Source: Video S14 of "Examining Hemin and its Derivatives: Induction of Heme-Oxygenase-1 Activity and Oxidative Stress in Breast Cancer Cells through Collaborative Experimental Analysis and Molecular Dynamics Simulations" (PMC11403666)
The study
The authors treat cultured MDA-MB-231 triple-negative breast cancer cells with hemin, a hemin-tyrosine conjugate (H-Tyros) or a hemin-styrene conjugate (H-Styr), and test migration, heme oxygenase-1, apoptosis markers, mitochondrial function and reactive oxygen species (ROS).

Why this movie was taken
It is one of a series comparing compounds and doses, with untreated labelled and unlabelled controls. Cells were loaded with 25 µM DCF-DA for 45 min, washed, then given H-Tyros in medium without serum or phenol red. By file order the dose is 4 µM; the paper's video numbering is inconsistent, so the dose is not certain. Green is DCF fluorescence, reporting intracellular ROS, overlaid on a greyscale image of the cells. Single panel, IncuCyte live-cell imager, one image per hour; printed clock 0d 0h 0m to 1d 0h 0m. Field 0.75 x 0.75 mm; scale bar 400 µm.

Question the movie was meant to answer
Does the ROS signal in cells given this compound change over 24 h, and if so, how and when?

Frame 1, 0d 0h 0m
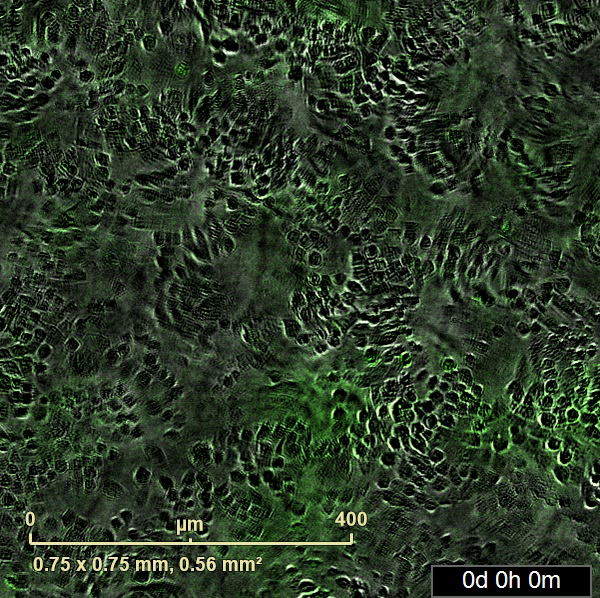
These MDA-MB-231 cells start the recording with a low, uneven DCF signal, the baseline against which any response to H-Tyros must be judged. Their mitochondria and NADPH oxidases continually make superoxide and peroxide, which catalase, peroxiredoxins and glutathione remove. Esterases inside each cell cleave DCF-DA and hold back the non-fluorescent product, which becomes fluorescent DCF when oxidised, so brightness reports accumulated oxidation more than momentary ROS. H-Tyros carries a heme group, whose iron can drive radical chemistry and may oxidise the probe directly. Heme also typically relieves Bach1 repression of heme oxygenase-1, which degrades heme to biliverdin, carbon monoxide and iron, so the net effect could be pro- or antioxidant and may change over hours.

The cells form a dense, patchy population, with many compact, rounded profiles crowded together and smoother areas between them where borders are hard to see. This line is usually spindle-shaped when well spread, so washing and serum withdrawal may have caused some rounding, although poor focus makes shape unreliable. Most cells are dim; a few scattered cells and some broader, hazy patches are brighter, probably reflecting differences in dye loading, cell density or redox state, with some possible extracellular dye. One time point cannot show a drug effect.

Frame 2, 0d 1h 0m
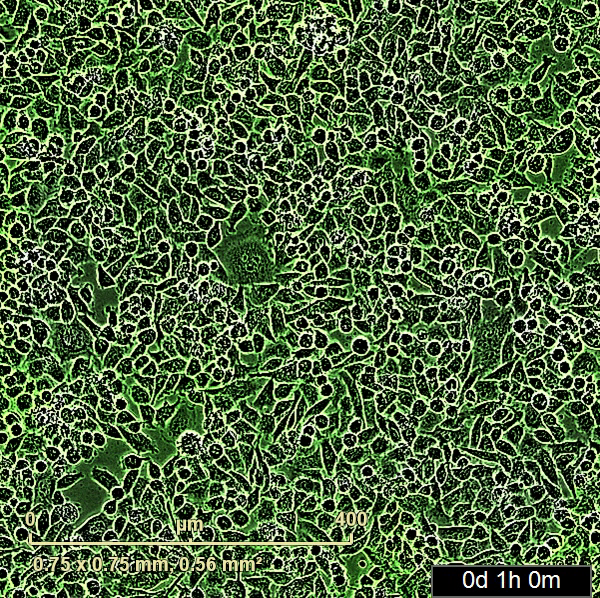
The DCF signal is now higher across nearly the whole field, but this is not clean evidence of an intracellular ROS burst or of an H-Tyros effect. Cell-free gaps glow at least as strongly as the cell layer, so much of the signal probably comes from DCF that leaked out, or from probe oxidised in the medium, where heme iron could act directly. In cultured hepatocytes, about half of loaded DCF leaves within 20 min (PMC8147027). Cells may also be oxidising retained probe through mitochondrial ROS or heme-driven peroxide chemistry. The sharp gain in focus makes the size of the rise uncertain, but other wells of the series, including an H-Styr well, step up in the same hour, even where their first image is in focus. A shared cause such as dye conversion, leakage or warming is therefore likely.

The cells form a nearly confluent, attached layer, mostly compact and polygonal with some spindles. An in-focus sister well shows small, rounded cells at 0 h, so some early rounding here was probably real, from washing and the medium change. A few very large, flat cells, possibly polyploid, lie among them. Scattered rounded cells could be mitotic or detaching, and granular clumps may be dying cells or debris; the blurred first frame cannot show whether these appeared after treatment.

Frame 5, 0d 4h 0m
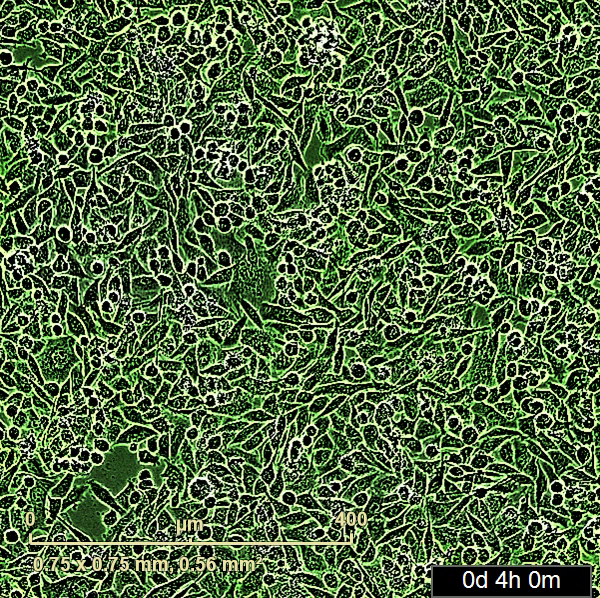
The cells are spreading and crawling, so this H-Tyros dose has not stopped their cytoskeletal activity. Between 1 and 4 h many compact polygonal cells lengthen into the spindles typical of this mesenchymal line, and several gaps close as neighbours extend into them, while a few small ones open elsewhere. This takes actin-driven protrusion, adhesion turnover and ATP, even without serum; recovery from washing probably contributes. Without the control here, a partial slowing of migration cannot be excluded.

The DCF signal shows no further field-wide rise after its early increase, and the remaining cell-free gap still glows, so an extracellular or background contribution remains likely. A plateau could mean that probe oxidation is balanced by leakage or bleaching, or that usable probe is running out; it does not prove that ROS production has stopped. One flat patch brightens at 2–3 h and then fades, possibly local oxidation. Rounded cells and granular clumps persist, without obvious mass detachment.

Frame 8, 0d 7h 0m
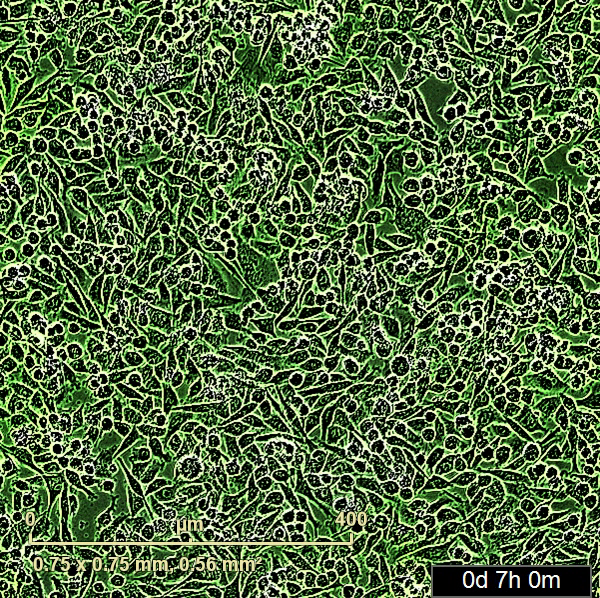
The monolayer is rearranging: some cells pull together and round up while others keep crawling. Between 4 and 7 h the large gap near the scale bar shrinks as spindle cells extend into it, so protrusion and adhesion turnover continue. Over the same hours new cell-free spaces open on the opposite side, mostly by 6–7 h, and compact, rounded cells gather into clusters nearby. Rounding needs actomyosin contraction and loss of substrate adhesion. Mitosis could explain some cells, including a rounded pair beside one new gap, but the clustering suggests that crowding, serum-free stress or early toxicity also contributes. No cell here can be called apoptotic from shape alone, and without the control the rounding cannot be assigned to H-Tyros.

The DCF signal shows no clear field-wide rise. Some areas near one edge look brighter, but the newly exposed gaps glow too, supporting a medium or background contribution. Clustered rounded cells do not stand out in DCF, so their rounding is not visibly tied to a local oxidative burst.

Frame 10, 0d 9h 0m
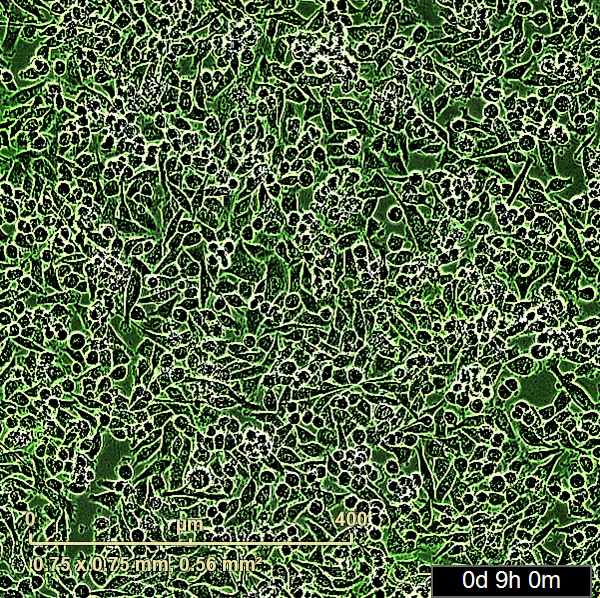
The cells continue to round and cluster while others crawl, so contraction and local loss of adhesion now open space about as fast as protrusion fills it. By 9 h more compact cells sit in tight groups, and a new gap has opened beside one cluster on the side where earlier gaps formed. The central gap is largely covered by spreading cells, but the gap near the scale bar has stopped shrinking and extends further between its neighbours. Long spindles beside the gaps show that cytoskeletal activity persists. A tightly apposed rounded pair beside the new gap fits recent division, but clusters this size more likely reflect cell–cell cohesion, crowding or stress.

The DCF signal does not rise with this rounding; across the field it is about a tenth lower than at 7 h, although the patch along one upper edge stays bright. Leakage, bleaching or dilution of the dye could explain the small drop, as could less ongoing oxidation. It therefore does not demonstrate an antioxidant heme oxygenase-1 response.

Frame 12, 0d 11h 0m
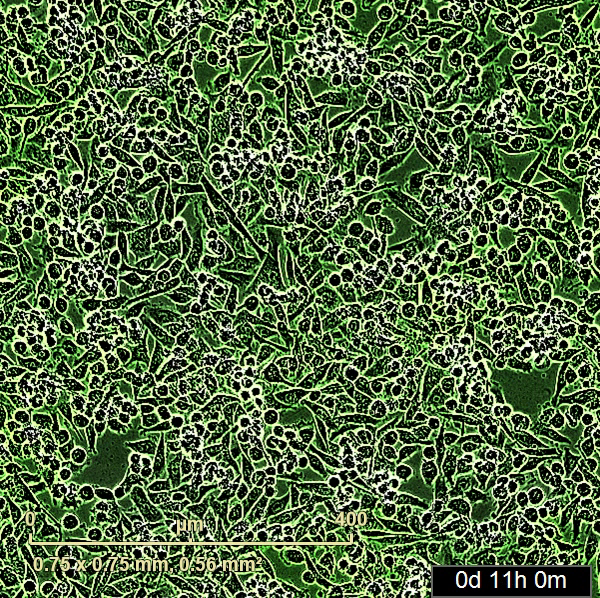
The balance has now tipped from filling gaps to opening them, as cells pull into tighter clusters and the layer retracts between them, so that cell-free area roughly doubles from 9 to 11 h. The gap on the side opposite the scale bar widens steadily, and further spaces open among the clusters above it. The gap near the scale bar broadens while cells cover its lower end, so crawling continues. Long, straight spindles border several gaps, suggesting that cells still anchored to the substrate are stretched by contracting neighbours. Actomyosin tension with weakening integrin adhesion would produce this. This line has little E-cadherin and forms only loose spheroids (PMC13116449), so the clusters may be loosely adhering or piled-up rounded cells rather than true epithelial islands. Serum-free stress, crowding and H-Tyros remain possible causes, and death is not established.

The DCF signal does not rise appreciably with this retraction, and the bright patch along the upper edge persists without spreading. Enlarging gaps glow as much as the cell layer, so background persists, and a late field-wide oxidative burst is not supported so far.

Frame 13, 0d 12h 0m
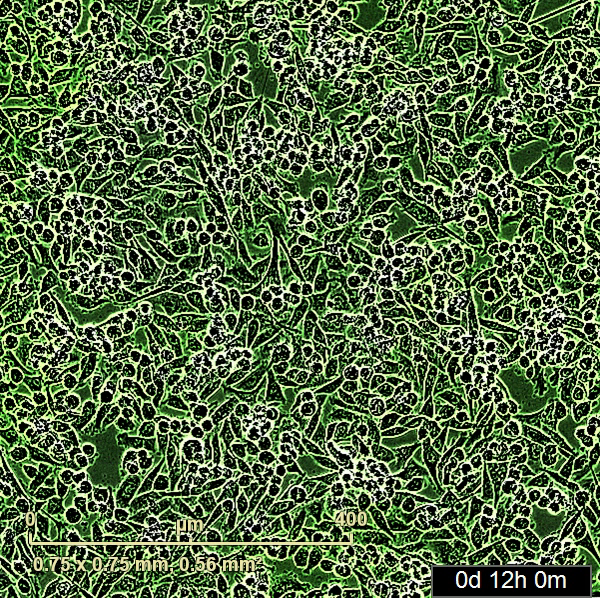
The cells now refill more space than they open, so the wide gaps of the previous hour were not the start of a steady retraction, and cell-free area falls by about a third from 11 to 12 h. Cells at the edge of the large gap opposite the scale bar push into it, and the gap near the scale bar narrows. Of two spaces in the upper layer, one is nearly covered and the other shrinks. Meanwhile cells part at new sites, including the left side, the centre and below the large gap.

Compact cells still gather into rosettes, some with long spindles running into them. Probably, contracting groups pull on anchored neighbours while Rac- and actin-driven protrusion refills exposed substrate. Such fast exchange means many cells remain motile and energised, though some clustered cells may be stressed.

The DCF signal shows no field-wide rise; slight brightening along the left edge, where a patch was already bright, is too small and local to call a ROS response.

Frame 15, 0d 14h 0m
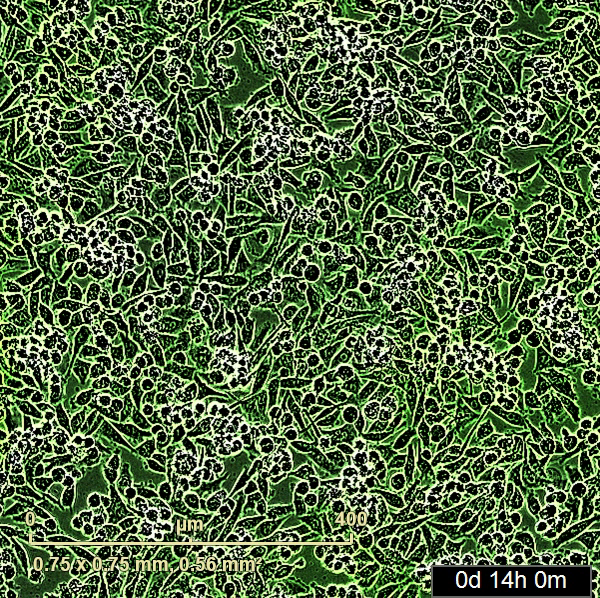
The cells keep trading territory, filling exposed substrate in one place while neighbours pull apart in another, so motility is intact 14 h into H-Tyros exposure. By 13 h cells crawl into the large gap opposite the scale bar, and others break up the gap just above the scale bar, leaving the least open substrate since 7 h. By 14 h the left-side gap is covered, yet spaces widen again above the scale bar, beside the upper clusters and in the centre. Gaps that close and reopen within an hour or two fit turnover of protrusion and adhesion better than progressive loss of the layer.

The rounded groups persist and some pack more tightly, probably through cohesion and contraction as spread cells stream around them. Some may be stressed or dying, but shape cannot tell, and no mass detachment is visible.

DCF along the left edge, brightest at 12 h, fades by 14 h, just as the lower right edge brightens, while the clusters show no matching rise. This looks more like local or illumination variation than a sustained ROS response.

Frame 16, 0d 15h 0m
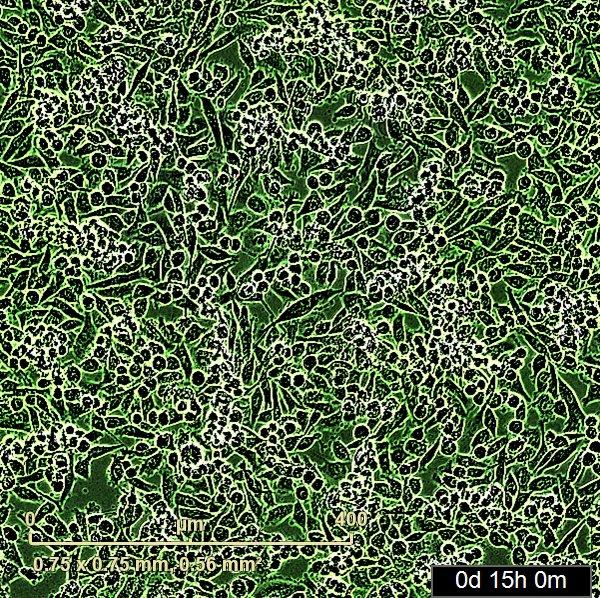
The cells go on exchanging territory at 15 h, and the rounded groups take their largest hourly step, joining up as well as tightening until close-packed cells occupy at least half as much area again as at 14 h. Left of centre, two clusters that were separate at 14 h are linked by a column of compact cells, flanked by long spindles lying parallel to it. Probably the clusters pull on cells anchored between them, and that tension lines up the neighbouring spindles, although crawling cells could simply have met there; hourly images cannot follow each cell.

Just above the scale bar, spread cells cover the side branches of the gap while its main part widens. Elongated cells also extend into the large gap opposite, as small spaces open in the centre and upper layer. Protrusion and adhesion turnover therefore continue, with no obvious mass detachment.

The DCF signal shows no field-wide rise and does not increase in the merging clusters, so this contraction is not visibly tied to a new oxidative burst.

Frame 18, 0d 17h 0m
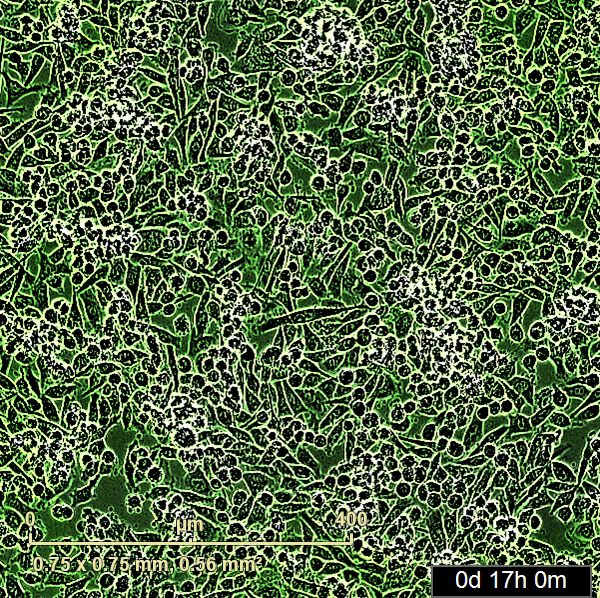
Several of the rounded groups are consolidating into compact, probably multilayered aggregates. The loose band of cells at the top edge keeps its ragged shape at 16 h, then by 17 h has drawn into a round mass roughly 90 µm across; neighbouring groups and one at the right edge also tighten. Actomyosin contraction and cell–cell cohesion could minimise a group's exposed surface this way, as weakly adherent cells pile up. Stressed or dying cells may be included, but shape cannot show that.

The bridge I described at 15 h was not a lasting merger: the column loses definition as its cells shift towards groups above and below. Spread cells still fill some spaces while others open, and the gap above the scale bar changes shape without closing, so motility persists alongside aggregation.

DCF shows no sustained field-wide rise and no increase in the compacting groups. Brightening along the side edges is patchy and shifts between hours, so it is weak evidence for changing ROS.

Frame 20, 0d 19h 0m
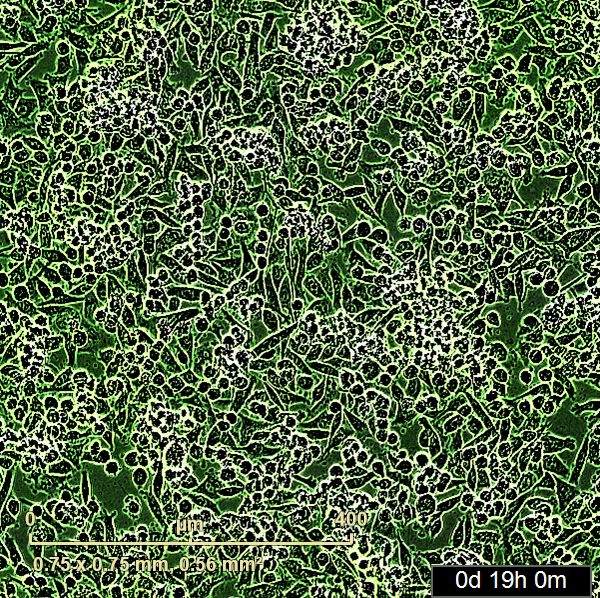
Cells keep rearranging their compact groups without adding much packed area overall, and the space they give up is now opening across the right half of the layer faster than neighbours refill it. Between the large aggregate right of centre and the one at the right edge, a gap opens by 18 h and persists, widened, at 19 h. Others appear among the upper clusters. Smaller groups tighten in the upper middle layer, while the big top aggregate holds its size. Probably, contracting groups draw in weakly anchored cells and thin the layer between them.

Aggregation is not uniform: the tight group above the scale bar spreads into a looser, elongated band. Cells also cover the upper lobe of the gap beside it, though its main part stays open. Groups can therefore loosen, and protrusion continues. The small particles in exposed gaps could be cell fragments, but do not establish death.

DCF along the left edge dims at 18 h and recovers at 19 h, while the lower right edge does the opposite, with no matching rise in the tightening groups. Edge changes that swap sides within an hour are unlikely to be a cell response, and a late, sustained oxidative burst remains unsupported.

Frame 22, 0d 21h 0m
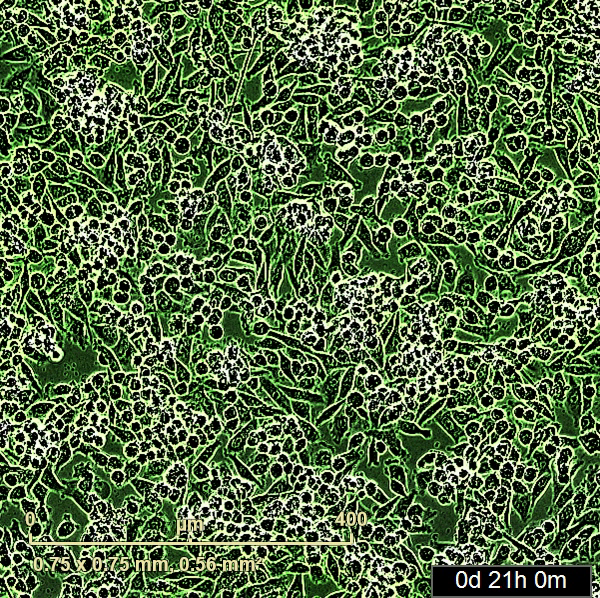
The cells refill the gap beside the right-edge aggregate while their aggregates split and regroup, so open space moves around the layer rather than building up. Spread cells cover most of the space beside that aggregate by 20 h, leaving only pockets at 21 h. The aggregate right of centre meanwhile separates into two lobes with elongated cells between them, so its cohesion is reversible, as expected of a line with little E-cadherin.

Space opens elsewhere: above that aggregate, and in the lower right, where a gap appears by 20 h and widens. Spindles fan out from the central cluster, probably anchored cells under its pull. More rounded cells crowd together above the scale bar, perhaps by gathering or by local loss of adhesion; a smooth bulge on one left-side cluster could be a bleb, but does not establish death.

DCF shows no sustained field-wide rise and no matching increase as groups split or gather.

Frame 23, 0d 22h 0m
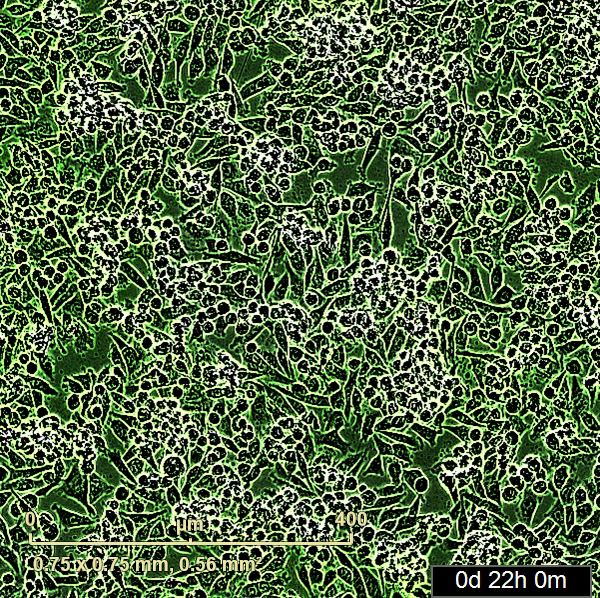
The cells in the upper right part with unusual speed, exposing substrate on both sides of the group between them within one hour. Toward the right edge, a small pocket at 21 h becomes a broad gap holding two almost isolated cells. On the other side, a thin strand roughly 100 µm long joins a rounded pair to a spindle below, probably a stretched tail or retraction fibre left as cell bodies pull apart faster than their adhesions release. Serrated margins along the gaps fit either retraction fibres or new protrusions.

Refilling continues: cells cover the space just above the right-of-centre aggregate as its upper lobe shifts into it, and others break up the lower-right gap. The whorl wrapped by curved spindles near the right edge loosens. The bulge I noted on the left-side cluster is gone, so it is weak evidence for death.

DCF does not rise where cells part or regroup, leaving this rearrangement without a visible oxidative counterpart.

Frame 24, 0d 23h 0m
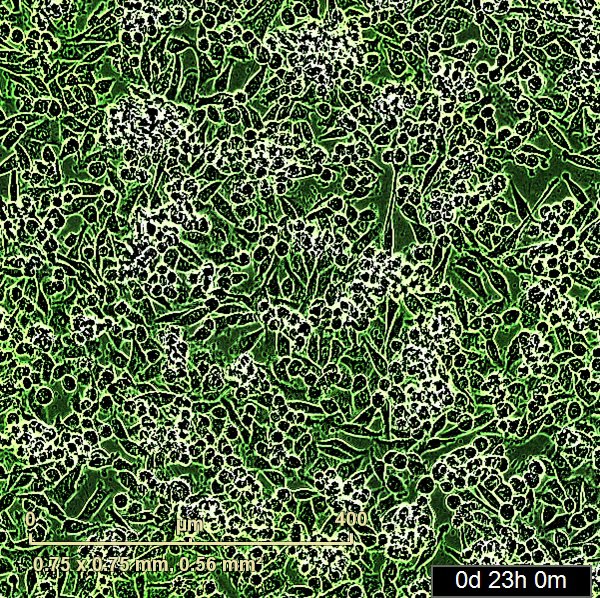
The aggregates on the left side regroup quickly. The broad upper-left mass pulls into a tighter one whose centre lies roughly 60 µm toward the middle of the layer, leaving spread cells where its outer part had been. Below it, compact cells that formed separate groups at 22 h now make one dense, irregular column. Shifts this large in an hour suggest loosely anchored cells carried by contraction and crawling of those beneath, although passive movement of weakly attached cells or reassembly from different cells is also possible.

Refilling continues: cells largely cover the left-side gap, leaving a pocket below, and partly fill the space beside the long strand. The strand itself persists, so its attachments resist more than a brief stretch, while substrate beside it and in the upper right stays exposed.

DCF shows no field-wide rise and no clear increase in the tightening aggregates, so this fast remodelling is still not visibly tied to a late oxidative burst.

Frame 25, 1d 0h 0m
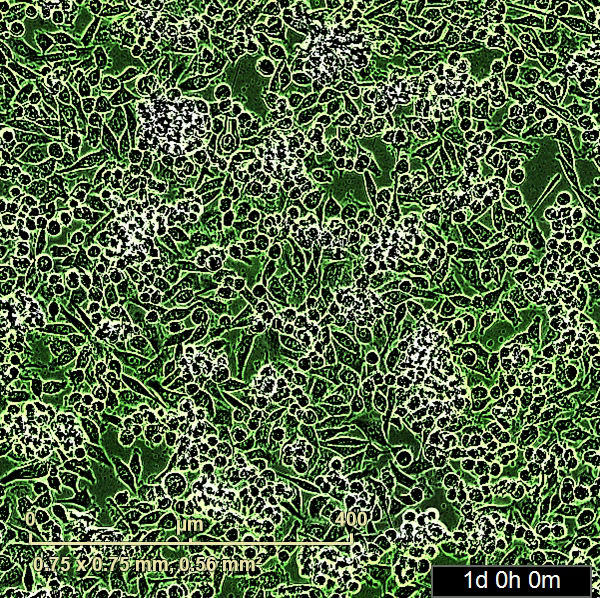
The cells end the day still contracting, releasing and refilling. The upper-left mass rounds into a compact aggregate about 90 µm across, while the dense column below it loosens, so cohesion remains reversible. The long strand is no longer distinct, and the upper lobe of the right-of-centre aggregate now occupies space beside its former path; probably the strand's attachments released or its cell shortened, though crawling neighbours could have replaced it. Cells cover the left-edge pocket as the gap above the scale bar widens around two spindles, and space opens between the top aggregates. Motility therefore lasts to 24 h, without obvious mass detachment, though some clustered cells may be stressed or dying.

DCF again shows no field-wide rise and no clear increase in the tightening groups, and it ends near its 1 h level. Five other wells of the series also step up in the first hour but then climb further, by about 10 to 50%. The flat course here could mean that H-Tyros limits oxidation, but one field per well, uncertain well identities, gaps that glow like cells, and dye loss leave this unproven. Other wells form aggregates too, mostly later, so aggregation is not specific to H-Tyros.

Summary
MDA-MB-231 cells trap esterase-cleaved DCF-DA, and its oxidation to DCF integrates mitochondrial and oxidase-derived peroxide, antioxidant removal and possible heme-iron chemistry. The heme group of H-Tyros could oxidise the probe, while induced heme oxygenase-1 would degrade heme; neither step is visible here.

DCF starts low and patchy at 0 h and is higher across the field at 1 h, when focus also sharpens. It then stays within about a tenth of that level to 24 h, with small dips (for example 8–10 and 18–20 h) and edge patches that come and go.

The cells change more clearly. From 1 to 4 h they spread, lengthen and close gaps. From about 7 h some round and cluster, probably through actomyosin contraction and weakened adhesion, while spindle cells keep crawling. Open substrate peaks at 11 h and is largely refilled by 13 h. Close-packed groups expand most between 13 and 15 h, compact by 17 h into probably multilayered aggregates, some about 90 µm across, and then hold a roughly constant total area while they split, loosen and regroup. Many cells remain motile, without obvious mass detachment.

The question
The movie answers this partly. The only field-wide DCF gain falls between 0 and 1 h, and the signal late in the day matches that at 1–3 h. The early gain is not an H-Tyros effect that can be identified: five other wells of the series step up in the same hour, even in regions already in focus at 0 h. Cell-free gaps glow at least as strongly as cells, so background, leaked dye or oxidation in the medium contributes heavily.

The later course is more telling. The other five wells keep rising, by about 10 to 50%, including a rise of about half with 8 µM H-Styr and of nearly 40% in the two wells that file order suggests are controls; this one does not. That fits less net probe oxidation with H-Tyros, but also lower loading, dye loss or a different display scale. If one of those two wells is indeed unlabelled, much of the signal is not DCF at all. With one field per well and dose and identities uncertain, an antioxidant effect is suggested, not shown.

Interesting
First, DCF stays flat here while sister wells climb. The difference in displayed signal is clear; its cause is not, and confidence in a biological meaning is low. Repeat with replicate wells, raw fluorescence at fixed scaling, an unlabelled well, a cell-free H-Tyros plus probe control and a ratiometric roGFP2-Orp1 sensor, with and without heme oxygenase-1 inhibition.

Second, cells gather into aggregates that can still split and regroup, most of the gathering being complete by 15–17 h. Other wells aggregate too, generally later, so crowding and serum-free stress are likely contributors, and H-Tyros may at most affect timing. Compare vehicle, serum and density controls, add a ROCK or myosin inhibitor, and stain for caspase-3 activity and viability. Packed groups show no DCF increase and read dimmer than their surroundings, as they do in the two sister wells compared, but their thickness and strong relief distort the signal.

Third, gaps open and refill within hours while the layer persists, suggesting that contraction and protrusion nearly balance. I am fairly confident of the exchange, less so of its mechanism. Image every few minutes with labelled nuclei, actin and paxillin, with and without Rac or myosin inhibition.

